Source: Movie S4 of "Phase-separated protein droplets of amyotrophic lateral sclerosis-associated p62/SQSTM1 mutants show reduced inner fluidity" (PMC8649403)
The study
P62 is an adaptor protein for selective autophagy that also binds KEAP1, a regulator of the NRF2 stress response. The authors compare wild-type p62 with missense mutants linked to ALS, frontotemporal degeneration or Paget's disease of bone, altered in or near the regions that bind LC3 and KEAP1. They test partner binding, NRF2 activation, turnover and the physical behaviour of p62-positive structures.

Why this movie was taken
It is one of ten matching time-lapses (wild type and nine mutants). This one shows L341V, an ALS-linked mutation in the LC3-interacting region. According to the text, GFP-tagged p62 was expressed in p62-deficient Huh-1 cells (a human liver cancer line) with doxycycline for 48 h. Single panel, greyscale; the bright signal is GFP-p62 L341V. No other marker is described. The printed clock runs from 59 s to 2 h 59 min 30 s, which works out at roughly 40 s per distinct frame. Scale bar 10 µm.

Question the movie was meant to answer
How do GFP-p62 L341V-positive structures behave over time in living cells, in shape, position and relation to one another?

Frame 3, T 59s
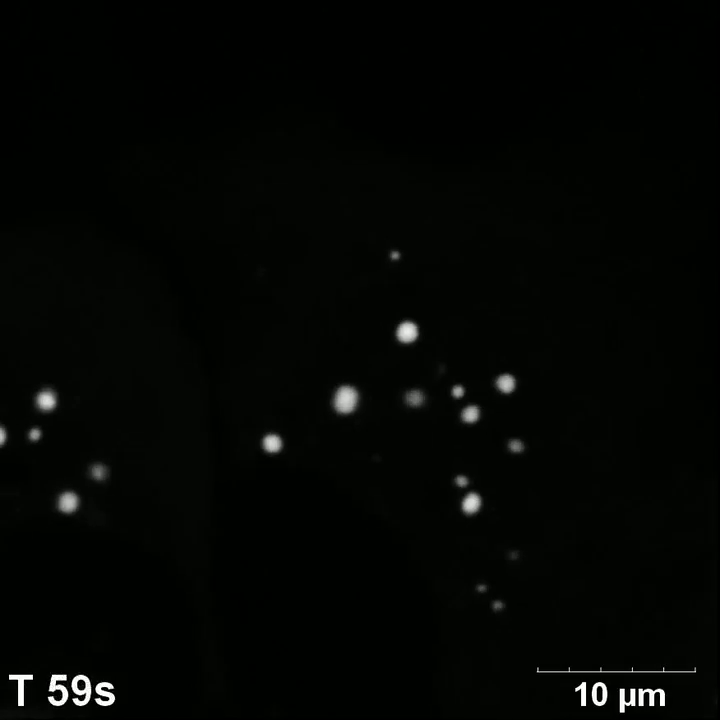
The p62 in these Huh-1 cells has gathered into compact bodies, leaving very little GFP signal in the surrounding cytoplasm. In other work, p62 chains itself into filaments through its PB1 domain and binds polyubiquitin through its UBA domain, and together these interactions condense p62 and its cargo into droplet-like bodies. Its LC3-interacting region then ties the bodies to the growing autophagosome membrane, and the adjoining motif captures KEAP1, which frees NRF2. L341V lies in the LC3-interacting region and lowers LC3B affinity about threefold [PMC4990988], so bodies may form normally yet be cleared less well. Because the cells lack endogenous p62, the mutant acts without wild-type protein to mask it.

After 48 h of induction, roughly twenty bodies are present, from about 0.5 to nearly 2 µm across, in two neighbouring cells whose faint cytoplasmic GFP is parted by a dark cleft. Each group lies beside a smooth, GFP-free area, probably the nucleus, though no DNA marker tests this. Most bodies are round and smooth, as surface tension would make a liquid, though a gel or a membrane-enclosed body could look similar. The largest is slightly oval, which could mean a recent fusion or two overlapping bodies. Dimmer ones may simply lie out of focus. The movie can now test whether bodies that touch fuse and round up, stick without merging, or disappear.

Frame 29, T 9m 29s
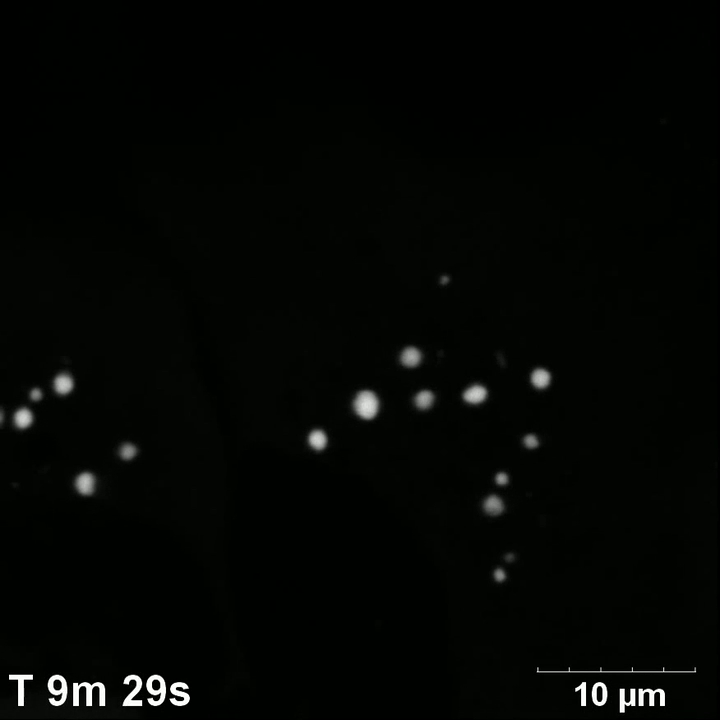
The p62 L341V bodies can coalesce, which favours a fluid interior over a solid aggregate. In the right-hand cell, a small body closes on a larger neighbour, touches it by about 6.5 min, shares a notched outline at 8 min and forms one smooth oval at 9.5 min. Taking minutes rather than seconds for bodies this small suggests a viscous material, probably because PB1 filaments and ubiquitin cross-links must rearrange as the contents mix. Two small bodies lower in this cell also touch and probably merge.

Proximity alone does not cause fusion: another small body swings around its larger neighbour but remains distinct, perhaps at a different depth. The largest body stays slightly oval, weakening the earlier idea that it had just fused. Bodies shift by up to about 3 µm, partly together, as though carried by cytoplasmic or whole-cell movement. Some brighten or dim, but focus changes could explain this, and no clearance is evident.

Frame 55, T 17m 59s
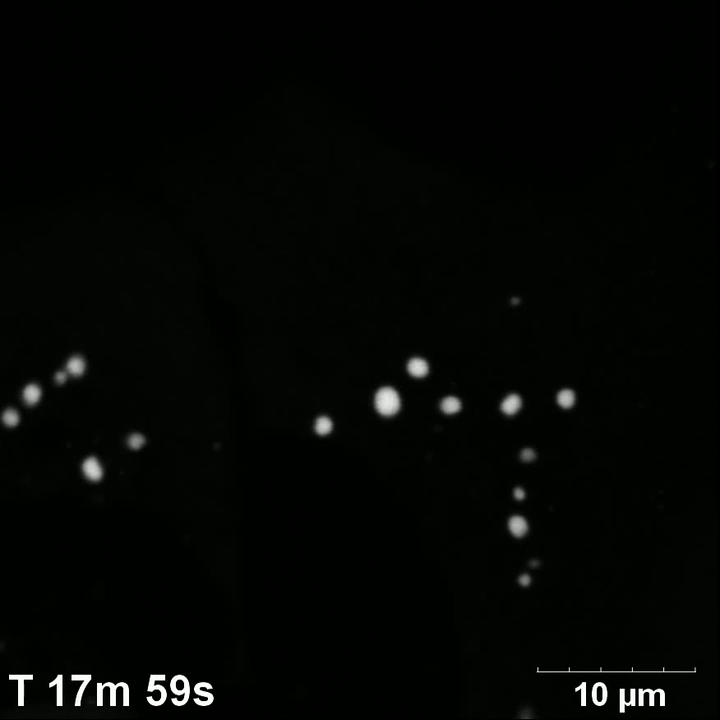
The p62 L341V bodies mostly persist and move without merging: all twelve followed in the right-hand cell remain, so coalescence is occasional and no clearance is evident. The body formed by the earlier fusion stays slightly elongated more than 8 min later, while its long axis swings as if it were turning. Its interior may therefore be very viscous or partly gelled, as cross-linked PB1 filaments could make it; the freely flowing liquid implied by easy coalescence now looks less likely.

The bodies drift mostly in one direction but unevenly, from about 0.5 µm to over 4 µm. Cell movement or cytoplasmic flow probably carries the group, with local transport or crowding adding differences. This narrows the gap between the largest body and its upper neighbour. In the left-hand cell, a small body comes up against a larger one, but both remain distinguishable.

Several bodies dim and recover while keeping their place in the group, favouring focus changes over p62 loss or recruitment.

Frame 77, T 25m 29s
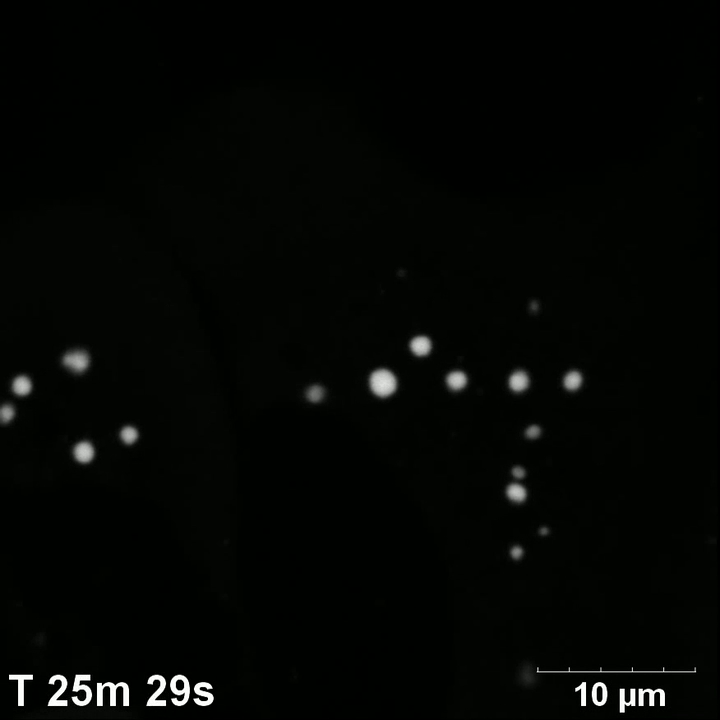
Two p62 L341V bodies in the left-hand cell may be starting to coalesce. The small body beside its larger neighbour closes the gap, touches it by about 23 min, and by 25.5 min shares one lobed outline with it. Overlap at different depths would look the same, so rounding into one body is still needed to show fusion. In the right-hand cell, another small body comes about 0.7 µm nearer a larger one but stays separate.

Several oval bodies, including the largest, become almost round over these minutes. Slow relaxation under surface tension would do this, which weakens my earlier suggestion of a partly gelled interior, although turning relative to the focal plane could contribute.

All twelve bodies in the right-hand cell persist, and a blurred extra one comes into view beside the nucleus at the field edge. Most drift 1–2 µm the same way, but the uppermost small one does not, so cytoplasmic flow or local transport probably adds to any whole-cell movement. The largest body and its upper neighbour separate again. The outermost body nearest the left-hand cell fades steadily, probably leaving focus, so this is not evidence of clearance.

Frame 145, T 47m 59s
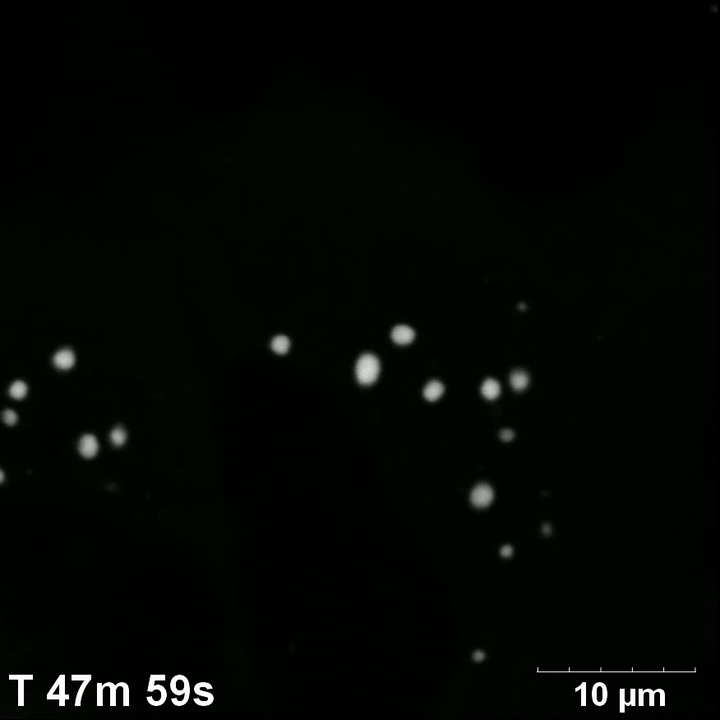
The small p62 L341V body above its larger neighbour in the right-hand cell now coalesces with it. They nearly touch at 29 min, share a lobed outline at 33 min, form one egg-shaped body by 37 min and are almost round by 48 min. The merged body is broader than either parent, so absorption fits better than overlap in depth. Taking about 15 min to round up supports a very viscous fluid, whose p62 cross-links probably rearrange slowly. In the left-hand cell, the suspected pair also becomes one rounded body, making fusion there likely.

The largest body, nearly round at 37 min, lengthens again without a visible partner, so my earlier reading of its rounding as relaxation is less secure; turning or cytoplasmic forces may change its outline.

The twelve followed bodies become eleven, a loss explained by fusion rather than clearance. The faded outermost body brightens again, supporting a focus change. Two other pairs draw closer, to roughly 2 µm between centres, but remain separate.

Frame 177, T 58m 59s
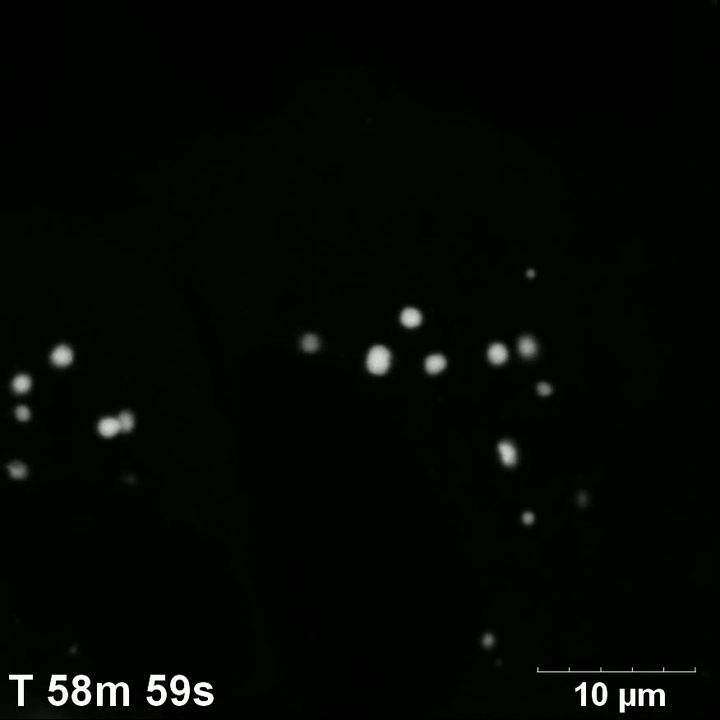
The fused p62 L341V body in the right-hand cell does not stay round. What appears to be that body narrows from 53 min and by 59 min is about 1.2 by 1.8 µm with a slight waist, having been nearly round. A soft, viscous condensate could be stretched by cytoplasmic flow or cytoskeletal pulling faster than surface tension restores it; a flattened or two-lobed body turning on edge could look the same. Its earlier rounding is therefore less secure evidence of complete liquid mixing. No fragment separates, so fission is not shown.

Bodies on this side of the cell move 2–4 µm in roughly the same direction, while the largest moves only about 1 µm, so the surrounding cytoplasm is probably shearing or the cell is changing shape.

In the left-hand cell, one of the approaching pairs closes from about 2 to 1.1 µm between centres and touches, but both lobes remain distinct. The other pair holds its spacing. The outermost body dims again, consistent with focus; no clearance is evident.

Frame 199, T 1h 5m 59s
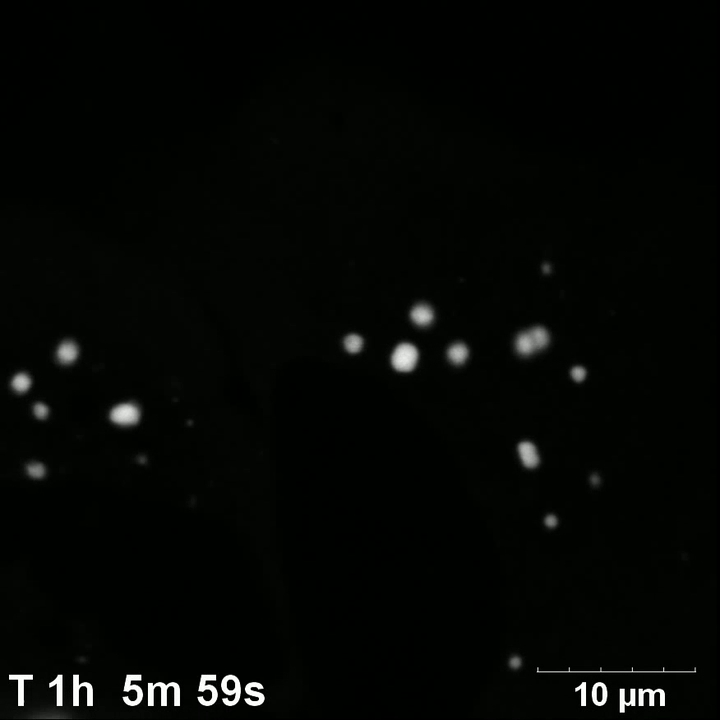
Two p62 L341V bodies in the left-hand cell, in contact at 59 min, now coalesce. They lose their separate lobes by about 1 h 2.5 min and remain one smooth oval, roughly 1.4 by 1.9 µm, at 1 h 6 min. Persistence of this single outline favours fusion over overlap, while its incomplete rounding fits a viscous interior.

In the right-hand cell, another pair closes from about 1.9 to 1.0 µm between centres and touches by 1 h 2.5 min, but a notch still separates the lobes. The waisted body shows two clear lobes around 1 h 4–5 min, then a smoother capsule, without splitting. This strengthens the possibility that its earlier fusion was incomplete, although stretching or turning remains possible.

Most bodies in this cell drift about 1–3 µm the same way, and the probable nucleus beside them shifts about 2 µm with them, so whole-cell movement probably contributes. The outermost body sharpens and brightens again, supporting a focus change; no clearance is evident.

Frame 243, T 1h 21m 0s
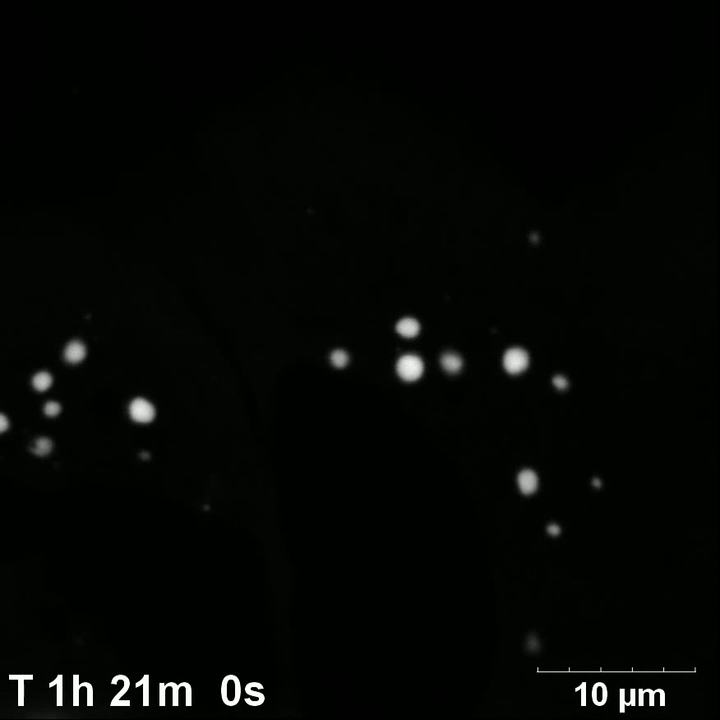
The touching p62 L341V pair in the right-hand cell completes coalescence. Its lobes share an egg-shaped outline by 1 h 11 min, are nearly round at 1 h 16 min and form a smooth sphere by 1 h 18.5 min. Two lobes of about 1.3 µm give a body near 1.7 µm, roughly what volume-conserving fusion predicts. Rounding about 16 min after contact matches the earlier event, supporting slow, viscous flow driven by surface tension.

In the left-hand cell, the fused oval also becomes nearly round by about 1 h 11 min, making overlap unlikely. The waisted body loses its waist but stays oval, about 1.3 by 1.7 µm, so relaxation may be continuing without fission.

The largest body's neighbours remain separate. One left-hand body now has a dark notch, which could be an internal pocket or several clustered bodies. The lowest right-hand body blurs and dims, probably leaving focus; no clearance is evident.

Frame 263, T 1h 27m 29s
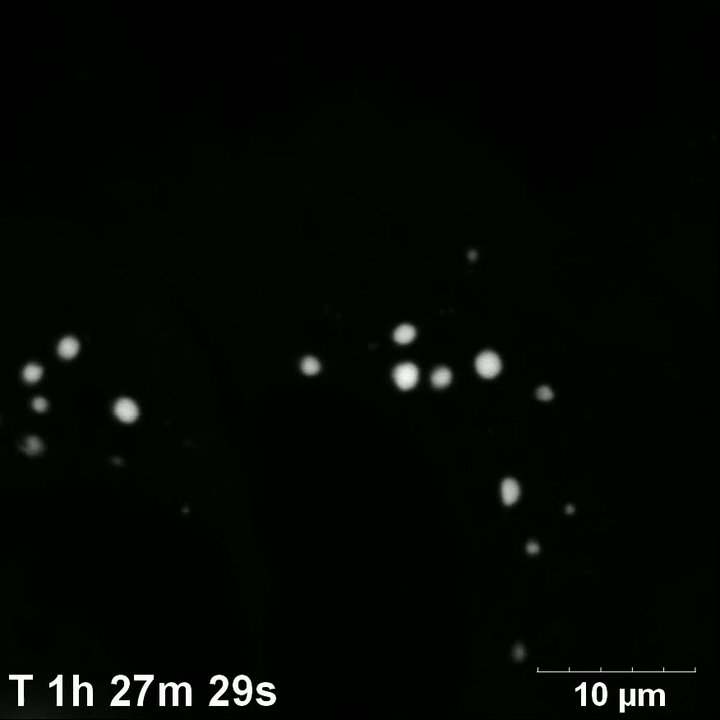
The p62 L341V bodies move without merging over these 6.5 min, so coalescence remains occasional. In the right-hand cell, the once-waisted body becomes nearly round by about 1 h 23 min, then lengthens again to roughly 1.3 by 1.9 µm with one flattened side. This reversal corrects my suggestion of continuing relaxation. It is also faster than the roughly 15 min other bodies took to round up, favouring a non-spherical body turning, although cytoplasmic forces could deform it.

Most bodies and the probable nucleus beside them shift about 1–2 µm the same way, supporting whole-cell movement. The largest body and its upper neighbour lag at about 0.5 µm, perhaps held by local structures, while two bodies behind them close in without touching. The small uppermost body travels about 3 µm toward the cell edge within 3 min, then returns about 2.5 µm within a minute, suggesting transport or local flow.

In the left-hand cell, the notched body stays irregular, and an edge body drifts out of view rather than being shown to clear.

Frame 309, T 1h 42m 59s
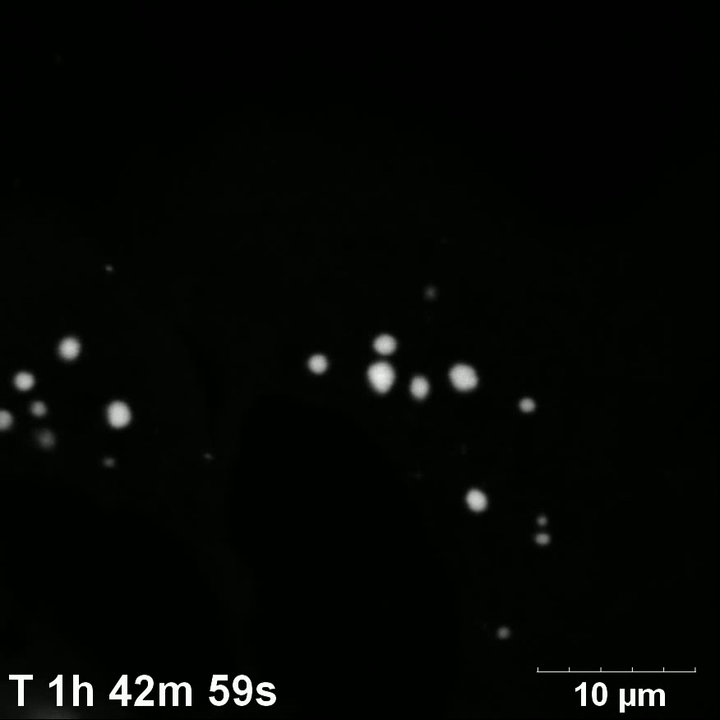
The p62 L341V bodies crowd together without coalescing, so proximity and even close contact do not guarantee fusion. In the right-hand cell, the largest body and its upper neighbour close from about 2.7 to 2.1 µm between centres by 1 h 35 min, then stay nearly touching for 8 min. Two small bodies approach from about 3.4 to 1.1 µm; the smaller then swings around the larger and remains distinct. A depth offset, intervening cytoplasm or slowly rearranging p62 surfaces could delay merging.

The body that had fused into a smooth sphere becomes oval by 1 h 32 min with no visible partner, so roundness need not be a settled end state. It lengthens from about 1.7 to 2.0 µm while narrowing slightly, as stretching at constant volume would do; this favours deformation by cytoplasmic forces, though turning could contribute. The once-waisted body shortens again, and the largest tapers at one end.

All eleven bodies followed here persist. Most drift with the probable nucleus, but the outermost one does not, suggesting local flow or tethering. A body reappears at the left-hand edge, probably the one that drifted out, which again argues against clearance.

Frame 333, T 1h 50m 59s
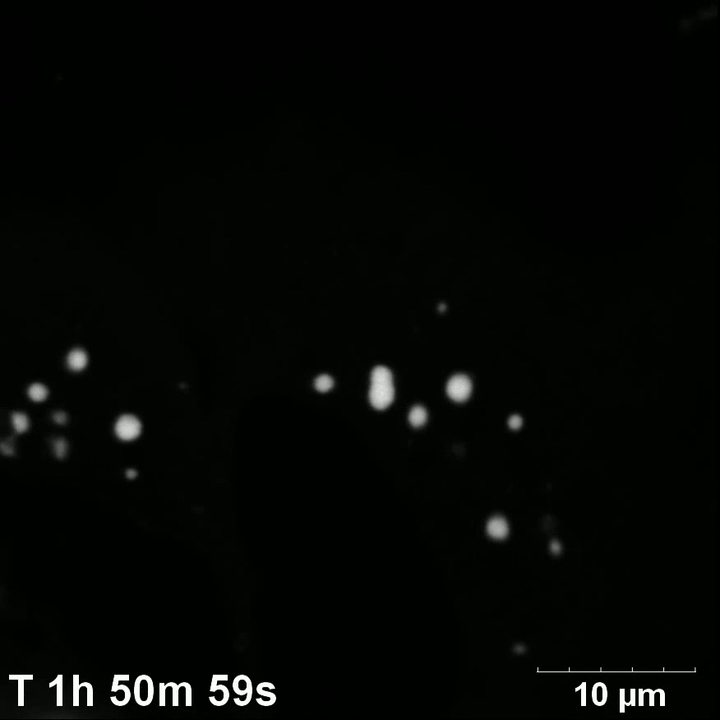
The largest p62 L341V body and its upper neighbour now appear to be coalescing in the right-hand cell, after lingering almost in contact. Their centres close from about 2.0 to 1.2 µm. They touch by about 1 h 47 min with a deep notch between them, then the junction broadens, and by 1 h 51 min they share a capsule about 1.7 by 2.9 µm with only a shallow waist. Surface tension would widen a neck this way once the p62 networks link, so reaching true contact may have limited the earlier delay. Overlap in depth remains possible until the body shortens and broadens.

The neighbour moves about 1.9 µm and the largest body about 1.1 µm in the same direction, so uneven cytoplasmic flow or transport probably brought them together. The large oval body beside them becomes nearly round without a partner, through relaxation or turning.

The two small bodies that had approached stay separate; both blur and only the lower sharpens again, which suggests focus change. No clearance is evident.

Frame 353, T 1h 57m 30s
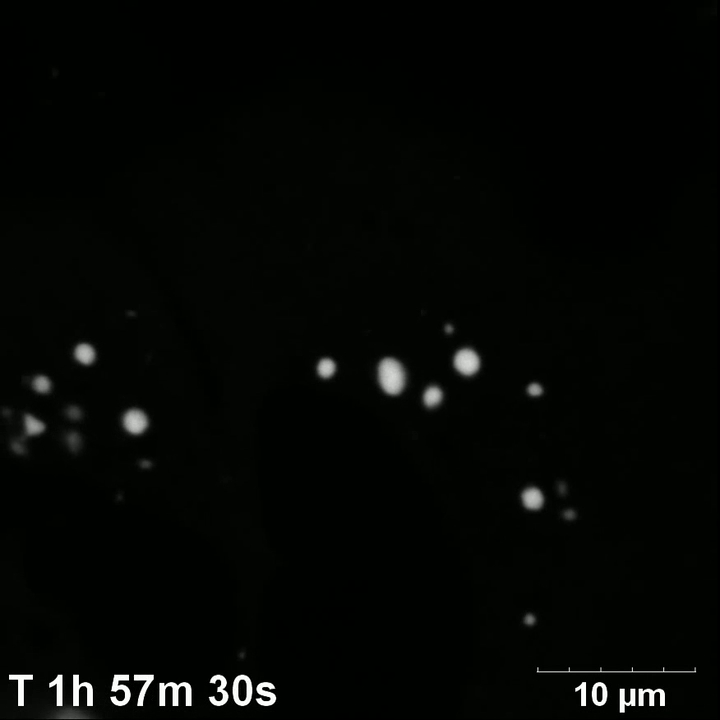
The largest p62 L341V body and its upper neighbour lose their waist and now share one smooth outline, so coalescence is well supported. The capsule shortens from about 2.9 to 2.5 µm without narrowing, as surface tension would produce by drawing material inward; overlap in depth is now less likely. About 10 min after contact the body is still oval, matching the slow rounding of earlier pairs and a viscous, cross-linked interior.

Most bodies in this cell move 1–3 µm the same way with the probable nucleus, but the small uppermost body shifts about 1.4 µm the opposite way within roughly a minute, then stays there. Cytoskeletal transport or local flow could carry it independently. The two small bodies remain about 1.7 µm apart while a larger one closes on them without touching.

In the left-hand cell, the body that drifted in from the field edge, not the notched one, takes a triangular outline by about 1 h 54 min and holds it for several minutes. A lobe below it and a fainter one beside it border a dark space, favouring a cluster or a gelled body over one simple droplet. The notched body stays blurred; no clearance is evident.

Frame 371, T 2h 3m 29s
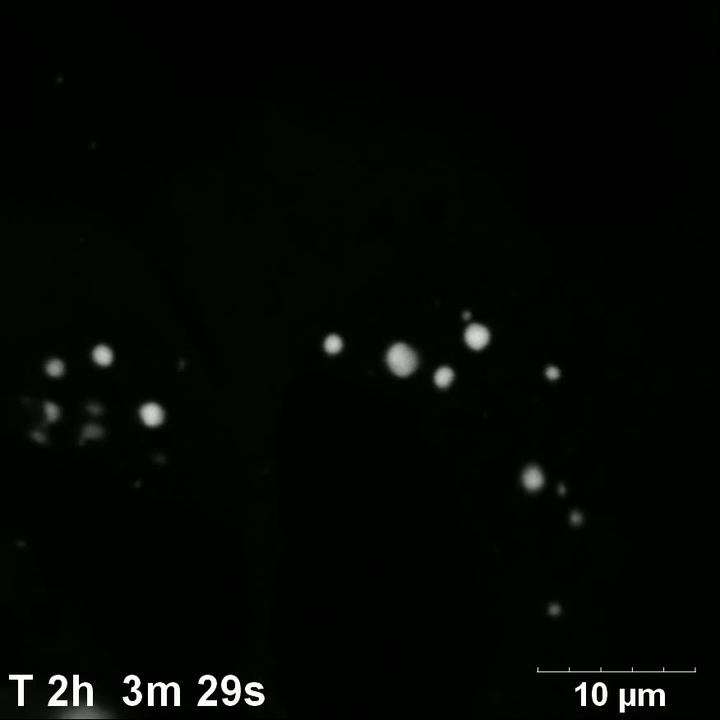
The p62 L341V body formed by the recent fusion becomes nearly round, completing coalescence. It shortens from about 2.5 to 2.2 µm while broadening from about 1.8 to 2.1 µm, so material flows inward as surface tension predicts, making overlap in depth unlikely. Rounding about 16 min after contact matches the earlier events and again supports a very viscous fluid, with p62 cross-links probably rearranging slowly.

The small uppermost body closes from about 2.4 to 1.4 µm between centres on the large body below it. It ends almost in contact but remains distinct, so this is an approach only. The two small lower bodies separate slightly, and hardly follow the 1–2 µm drift of most others, suggesting local flow or tethering.

All ten bodies expected after this fusion persist in the right-hand cell. In the left-hand cell, the triangular body dims and looks more crescent-like among blurred neighbours. Defocus could explain this, so neither remodelling nor clearance is shown.

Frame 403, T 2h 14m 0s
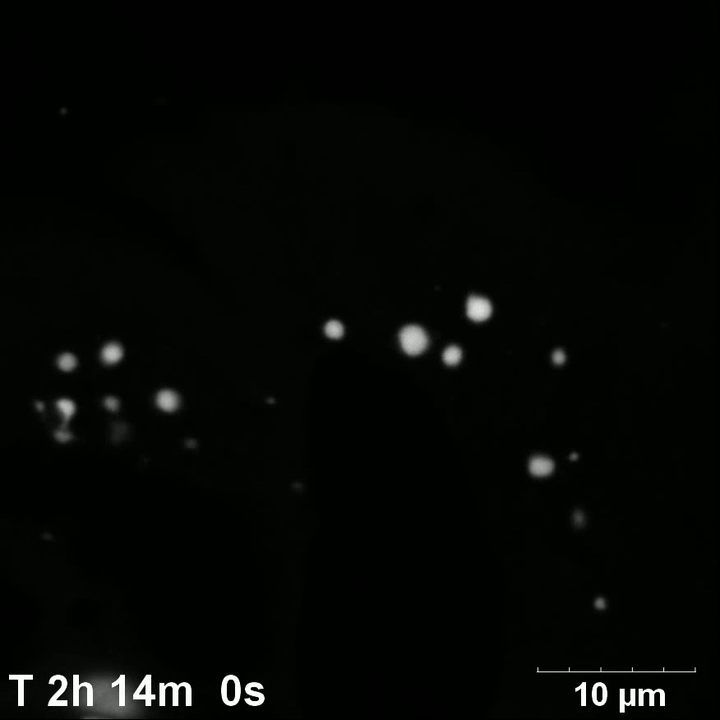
The small uppermost p62 L341V body in the right-hand cell may be starting to coalesce with the large one below it. After about 7 min almost in contact, it touches by 2 h 12.5 min and by 2 h 14 min is only a corner on the larger outline. Absorption would look like this, but so would overlap in depth, so the corner must round away to settle it. The body formed by the previous fusion stays nearly round.

The large lower oval swings its long axis through about 90°, passing obliquely, which favours turning over relaxation. Its small neighbour moves around it without merging and draws away from the next body, from about 2.1 to 3.9 µm; that body nearly fades, then partly recovers, consistent with focus.

In the left-hand cell, the crescent-like body brightens again and shows a thin bridge to the body below, favouring a linked cluster or partial gel over a simple droplet. No clearance is evident.

